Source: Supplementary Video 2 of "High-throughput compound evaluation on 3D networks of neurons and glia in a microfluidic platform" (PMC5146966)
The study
The authors seed human iPSC-derived neural cells, mixed with Matrigel, into the OrganoPlate, a 384-well-format plate with 96 microfluidic chips. They characterise the cultures by staining and calcium imaging, and test compounds on them.

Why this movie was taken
It follows a co-culture after seeding. Terminally differentiated iCell neurons and iCell astrocytes, from a healthy individual, were mixed in equal numbers with the gel solution and seeded in the gel channel. No compound is mentioned. Imaging is phase contrast with no fluorescent marker, so no label tells the two cell types apart. Single panel, labelled from top to bottom: gel channel (where the cell-gel mix is loaded), phaseguide (a capillary pressure barrier meant to restrict the gel to its channel) and medium channel (holds culture medium, in direct contact with the gel without a membrane). One image every 15 min, 56 frames; printed clock 00:00 to 13:45 hours. No scale bar is visible in the frames seen.

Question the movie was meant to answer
What do the cells do, in shape, position and arrangement, during the first hours after the start of imaging, and does this differ between the labelled regions?

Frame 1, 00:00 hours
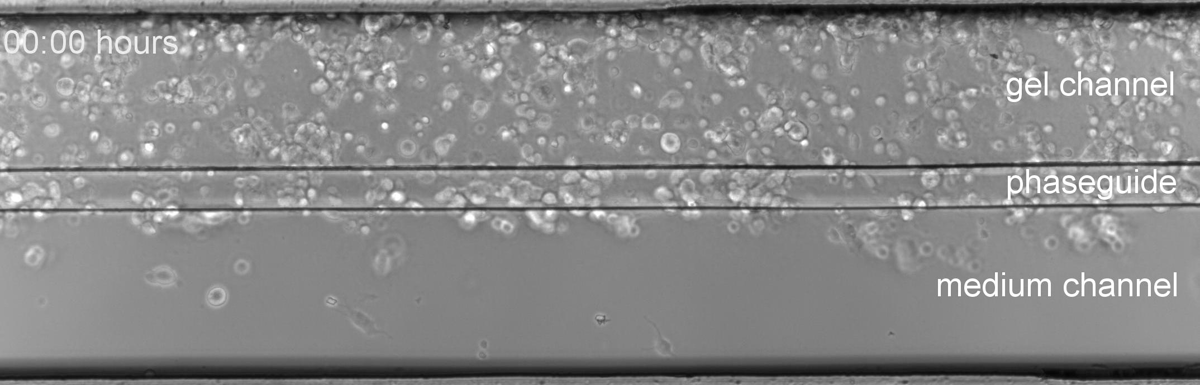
Human iPSC-derived neurons and astrocytes, dissociated and mixed in equal numbers, are beginning to rebuild a tissue inside Matrigel, a laminin- and collagen IV-rich matrix that cells grip through integrins. Culture medium lies directly against the gel, so nutrients and oxygen can diffuse in without a membrane. In other cultures, neurons replated this way extend actin-tipped growth cones and microtubule-filled neurites, while astrocytes spread, migrate and pull on matrix and neighbours. The movie asks how quickly such behaviour starts here, and whether cells in the gel, over the phaseguide and in the medium channel differ.

At clock zero most cells are still round and refractile, as expected after dissociation, when adhesions and processes have been lost. They sit singly or in loose clumps at several depths in the gel channel, some sharp and others out of focus, which fits suspension in a three-dimensional matrix. Cells also crowd the phaseguide and its medium-side edge, so some of the mix probably crossed the barrier. Of the few cells in the medium channel, a couple are already elongated with a thin process, suggesting they have attached to a surface and that recovery began before imaging. Shape alone cannot establish whether these are neurons or astrocytes, or whether the round cells are all viable.

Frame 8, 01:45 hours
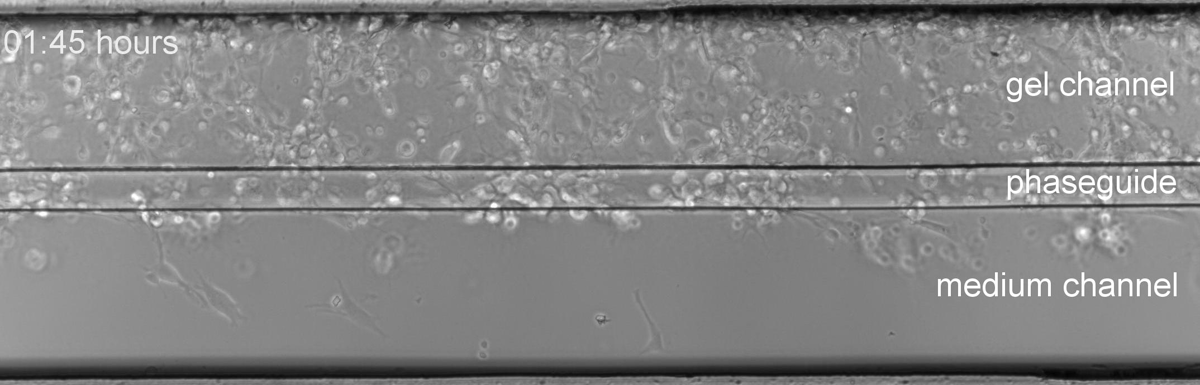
The cells are anchoring and rebuilding their cytoskeletons, and within 1 h 45 min many have gone from suspended spheres to spread, polarised shapes. In the gel, bright round cells give way to flatter, elongated ones with thin processes. The change is under way by 00:30 and clear by 01:00. It is not synchronous: one large round cell near the phaseguide holds its shape past 01:15 and is lengthening by 01:45.

The sparse medium-channel cells show it best. A sphere still round at 00:30 is spindle-shaped by 01:00, lying end to end with a neighbour that in the same half hour has sent a process as far as the cells at the phaseguide edge. Probably integrin engagement with adsorbed matrix is triggering actin-driven protrusion, with microtubules stabilising the longer processes. Such broad spindles would suit astrocytes, but young neurons cannot be excluded.

Crowded cells on the phaseguide change less and many stay rounded, perhaps because they have more neighbours and less free surface. By 01:45, though, a few at the medium-side edge put out short, thin processes toward the open medium. A few isolated medium-channel cells also remain round, so they are slow, poorly attached or not viable.

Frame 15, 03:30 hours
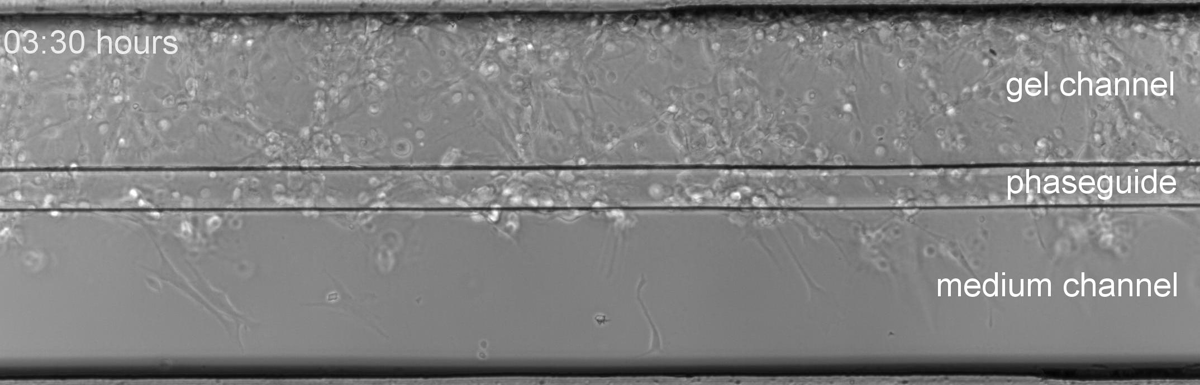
The cells are moving from spreading to outgrowth, most clearly where the crowded phaseguide edge meets open medium. Edge cells send long, thin extensions into the medium channel. One group toward the right is short at 02:15 and reaches about twice the phaseguide's width by 03:30, and fainter extensions appear elsewhere along the edge. Most of them point away from the crowd, probably because free, matrix-coated surface permits actin-driven protrusion while neighbours inhibit it; attraction to something in the medium is possible but untested. These could be stretched astrocytes or neurites.

In the gel, more cells flatten and lengthen, and fine processes now bridge gaps between clumps, though phase contrast cannot show whether they form junctions or synapses. A large round cell near the left end flattens by about 03:00. Many cells on the phaseguide stay rounded, but one small bright cell shifts toward the gel, so some may be motile.

The attached medium-channel pair lengthens, while a few isolated round cells there still do not spread.

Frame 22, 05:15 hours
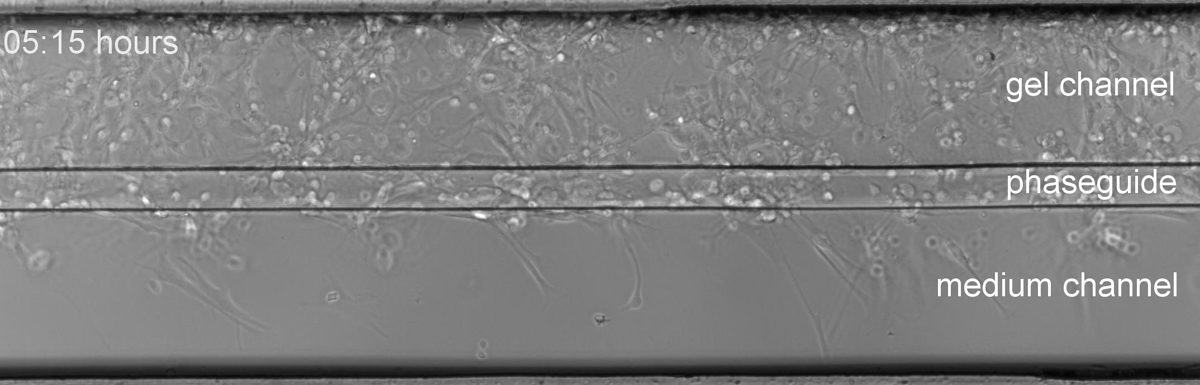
Cells are now migrating as well as extending, and not only away from the crowd. A lone spindle cell near the far wall of the medium channel has been lengthening one process toward the phaseguide since the start. Its body stays put until about 04:00, then moves roughly one phaseguide width the same way by 05:15, as its rear lets go and rounds up. Its process now reaches the edge cells, but the body is still about two phaseguide widths from them. This suggests front adhesion and actomyosin-driven rear retraction, perhaps guided by secreted cues and now by contact; it weakens a simple picture of outgrowth into free space.

Other edge cells still advance outward. The longest extension to the right nears the far side of the medium channel by 04:15 to 04:30 and then lengthens little, while one near the middle thickens into a spindle, probably as its cell body follows. This translocation would suit astrocytes, but neurons can also move their somata. The left-hand pair, by contrast, loses its thread to the phaseguide edge by 04:30, so contacts can be given up as well as made.

The phaseguide cells are flattening too, more slowly than the gel cells, so crowding may delay spreading rather than block it. Gel cells keep elongating into a denser meshwork, while some round cells persist in every region.

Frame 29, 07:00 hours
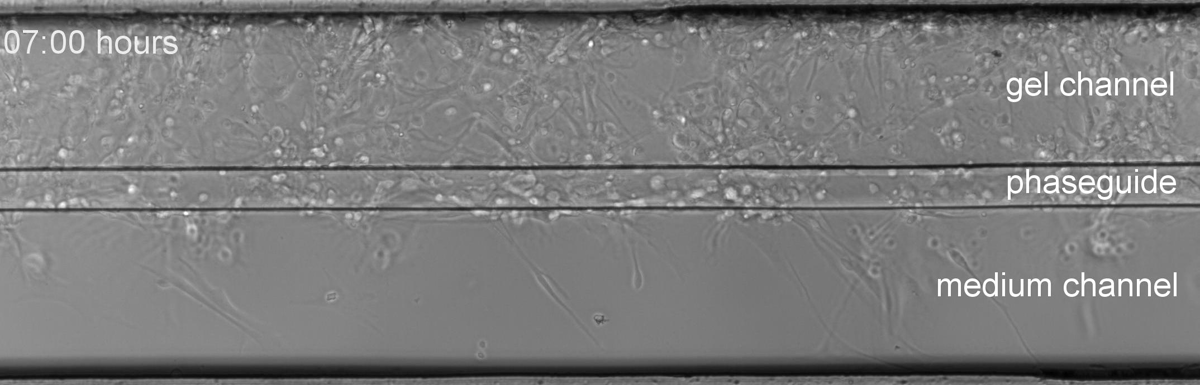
The outgrowth is becoming whole-cell migration, in both directions across the medium channel. Near the middle, a cell that came out from the phaseguide edge carries its spindle-shaped body in open medium, a long process leading toward the far wall and a thin tail still reaching back. This probably reflects new adhesion at the front and actomyosin contraction moving the body, and it would suit an astrocyte, though a migrating neuron is not excluded.

Beside it the lone cell goes the opposite way. Its rounded body, now a bulb at the rear of its process, moves another half phaseguide width toward the edge while the process ahead shortens, as expected when a body is drawn up behind an anchored front.

Farther right, edge cells send three very thin processes as far as the far wall by 07:00, and the first to arrive bends as it gets there. One of them trails a spindle-shaped body still close to the edge. These could be neurites or stretched glial processes.

A round-cell cluster near the right end shifts and seems to tighten while staying tethered to the edge. The left-hand elongated pair changes little, and isolated round cells still do not spread, although one has drifted in to join an edge cluster. Gel cells keep remodelling, but more subtly, suggesting that their main spreading phase is slowing.

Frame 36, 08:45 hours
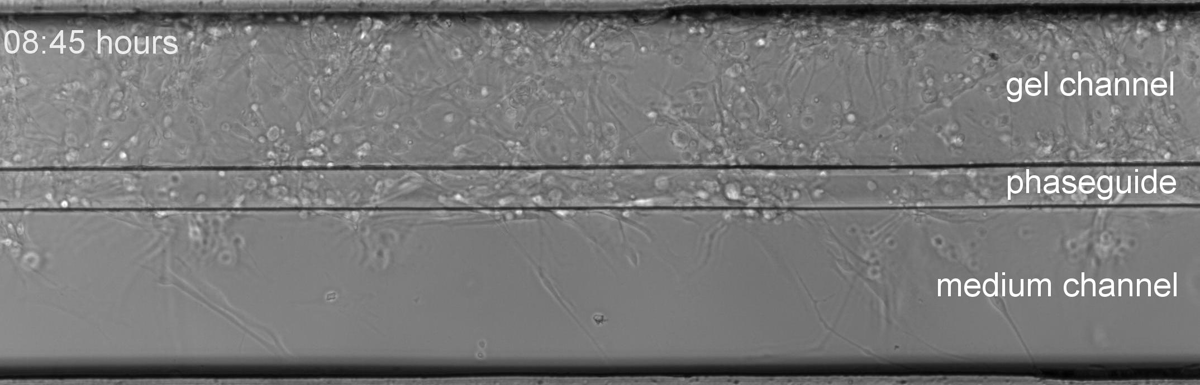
The outgrowth is turning into selective remodelling, in which some cells keep moving while others hold their ground. Toward the right, a spindle-shaped cell body leaves the phaseguide edge and slides about one and a half phaseguide widths along the long process laid down ahead of it, whose tip is already at the far wall. The process in front shortens as the body advances, so the body is probably drawn forward by tension on an anchored front. Migrating neurons move this way, by leading-process extension and then soma translocation (PMC7490296), but glial cells can too.

The lone cell's body keeps approaching the edge, another half phaseguide width. The middle spindle cell barely moves its body, but its tip has reached the far wall. The left-hand pair becomes longer and more distinct, its tip also nearing that wall. One process that has met the wall now runs along it, perhaps by contact guidance, as axons are known to follow edges (PMC11497309). Shorter extensions still emerge along the edge.

Rounding now also runs in reverse. Near the left end of the gel, a bright round cell becomes evident by 08:00 beside a spindle cell that stays elongated, and a phaseguide cell becomes rounder and brighter while a nearby bright one fades. Detachment, dying or movement into focus could explain this; division is less likely in terminally differentiated cells. Elsewhere the gel meshwork changes only subtly.

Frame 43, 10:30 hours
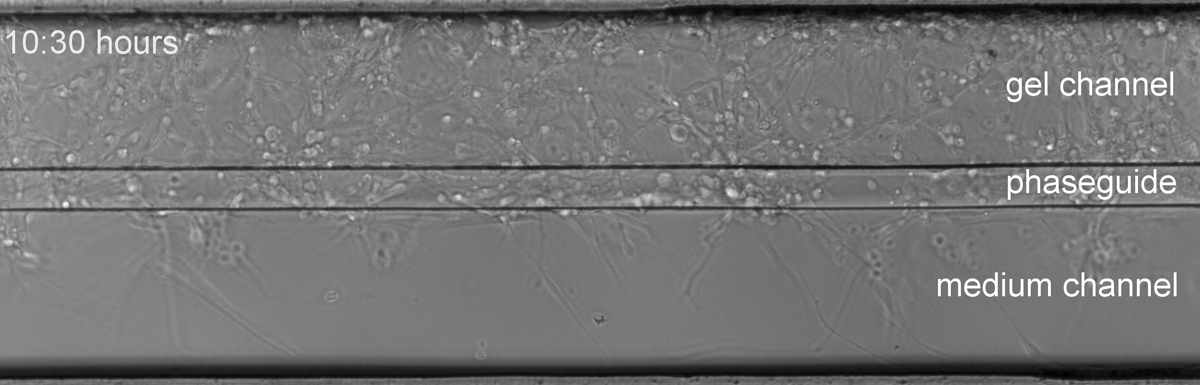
The cells at the phaseguide edge are launching a second wave of outgrowth, while a pioneer completes its crossing. The right-hand body that left the edge earlier glides fairly steadily, at a little under one phaseguide width per hour, and reaches the far wall by 10:30 with a thin tail behind it. This confirms that at least one swelling on a long process is a whole cell body, not cargo, although not whether it is neuronal or glial.

Right of the middle, a short edge extension lengthens into a long, curved process by 10:00, then its tip hooks and pulls back by 10:30, so its hold on the surface is probably weak. Its neighbour farther right becomes a thicker spindle along a previously fine track. The process following the far wall keeps lengthening along it. The lone cell slows about one phaseguide width short of the edge, its rear flaring into a small foot. The left-hand pair stretches farther and thins, suggesting traction between its anchored ends.

In the gel near the left end, a clumped cell becomes angular and a fine process extends toward a round neighbour. The bright round cell noted earlier dims by 10:15 to 10:30, so its rounding may be temporary, though loss of focus is possible. On the phaseguide below it, another cell rounds yet keeps a thin process, perhaps as its body contracts. Isolated medium-channel round cells remain unspread.

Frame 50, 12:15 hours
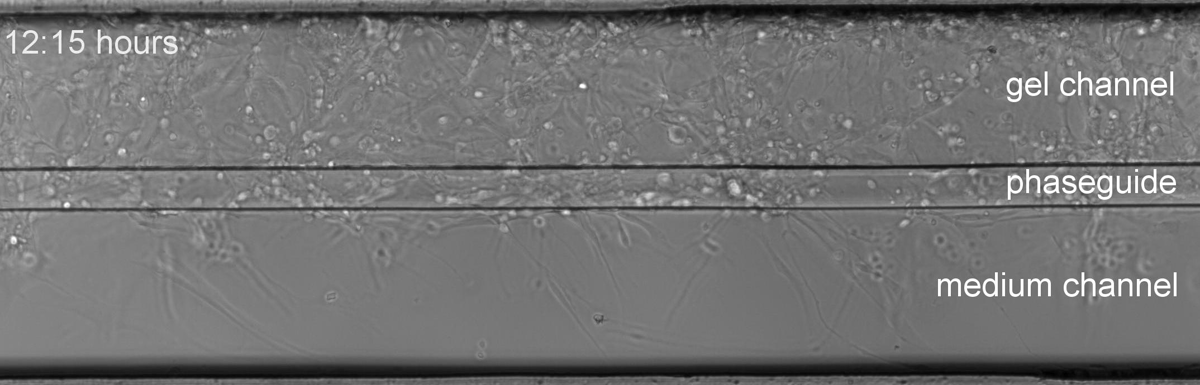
The cells at the phaseguide edge are probing the medium channel by trial and error. Right of the middle, the curved second-wave process shortens further until about 11:00, then grows out again along nearly the same line, almost regaining its earlier length by 12:15. A rounded swelling comes clear of the edge at its base and settles there. This is probably the cell body, pulled a short way forward by microtubule motors and actomyosin; either cell type can do this.

The process following the far wall keeps growing at about one phaseguide width per hour, so an edge may give steadier support than the open floor. The cell that crossed to the right is now lost in the wall's dark border, and the trail it left thins. Isolated round cells keep round bodies, but fine processes now reach out beside one pair; whether these come from the pair or from cells behind is unclear.

Near the left end of the phaseguide, the cell that had rounded while keeping a thin process loses its bright body by about 11:30, leaving a flatter form nearer the medium-side edge. That favours temporary contraction followed by re-spreading, although loss of focus is possible. In the gel nearby, a round cell becomes teardrop-shaped along a fine process, probably under tension.

Elsewhere the gel meshwork is largely maintained. Small, very bright bodies are no more numerous than before, though one in a tight medium-channel cluster at the left end becomes conspicuous, perhaps a shrunken dying cell or debris.

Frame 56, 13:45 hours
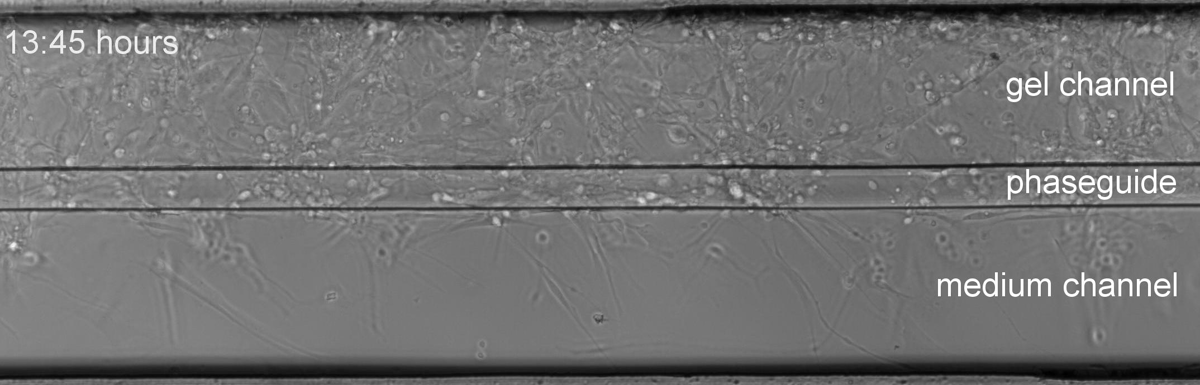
The phaseguide-edge cells are still exploring as the movie ends, with advance and withdrawal side by side. At the right end, a rounded swelling emerges beyond the round-cell cluster by about 12:30 to 12:45 and moves steadily toward the far wall, probably a cell body advancing along a process. The long process left of this group thickens midway and its thin tip nears the wall, while a shorter extension left of the middle lengthens markedly.

The cell with the curved second-wave process changes direction. That process withdraws after about 12:45, while the swelling stays in place and by 13:45 carries a new, forked process pointing another way. This looks like repolarisation: one protrusion loses its grip and another takes over, probably through local shifts in actin assembly and adhesion, although part of the fading could be defocus. The lone cell has meanwhile drawn in among the edge extensions, where its outline merges with theirs.

Near the left end, a phaseguide cell stretches a thin process to the medium-side edge. Several very bright bodies dim, so focus or clearance may explain them as well as death. Gel cells otherwise keep their meshwork.

Over 13:45 hours, gel cells built a network, crowded phaseguide cells spread more slowly, and edge cells invaded the medium channel, at least one crossing it completely. Which were neurons remains unresolved.

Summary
Dissociated human neurons and astrocytes rebuild contacts by gripping matrix, reassembling actin and microtubules, and pulling on surfaces and neighbours; these mechanisms are known from other cultures, not shown here. At 00:00 most cells are round in all three regions. By 01:00 to 01:45 many gel cells have flattened and sent out thin processes, and by 03:30 these bridge clumps. Gel cells then form a denser meshwork, which changes only subtly after about 07:00. Crowded phaseguide cells spread more slowly, over roughly the first eight hours, and some stay round.

Short processes appear at the medium-side edge by 01:45, and from 02:15 they grow long. Three reach the far wall by 07:00, and one later grows along it. Cell bodies follow: one leaves the edge at the right after 07:00 and reaches the far wall by 10:30. A lone cell moves the other way, its process touching the edge cells by 05:15 and its body closing in over the following hours. Later outgrowth is selective: a curved process extends by 10:00, withdraws, regrows and is finally replaced by a forked one pointing elsewhere at 13:45.

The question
The cells change from round and separate to elongated, process-bearing and partly networked, and some migrate. This part is answered clearly by comparing 00:00, 03:30 and 13:45. Regional differences are answered only partly. Gel cells spread early into a meshwork; phaseguide cells spread later and less completely; the medium channel starts with few cells and gains long, mostly outward-pointing extensions (03:30, 07:00, 10:30). Cell density, depth, focus and probably surface differ between regions, so location alone cannot be named as the cause. The movie shows one field, and cannot distinguish neurons from astrocytes or establish synapses.

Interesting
A lone spindle cell starts beside the far wall of the medium channel and moves toward the phaseguide, process first and body from about 04:00 until it slows near the edge after 09:00. Contact or secreted cues might attract it. The movement is certain, the cause is not. Tracking many isolated cells, with and without a nearby cell crowd or its conditioned medium, would test this.

Swellings on long processes differ in fate. The right-hand one that crosses by 10:30 is clearly a cell body with a leading process and a tail; another at the right end advances from about 12:30, and one near the curved process stays put while its processes change. In migrating neurons a leading process extends and the soma then follows (PMC7490296), but the movie does not show the cell type. Live nuclear labelling with neuron- and astrocyte-specific reporters would decide, and myosin II inhibition would test the pulling force.

One process that meets the far wall grows along it at about one phaseguide width per hour from about 08:00. Axons are known to follow edges (PMC11497309), so contact guidance is a fair guess, not a finding. Channels with differently shaped or coated walls would test it.

A few isolated round cells in the medium channel keep round bodies throughout, although nearby cells spread. They could be dead, poorly attached or lacking matrix or contact; late fine processes beside one pair leave open that some were only slow. Viability dyes and laminin-coated channels would separate these.

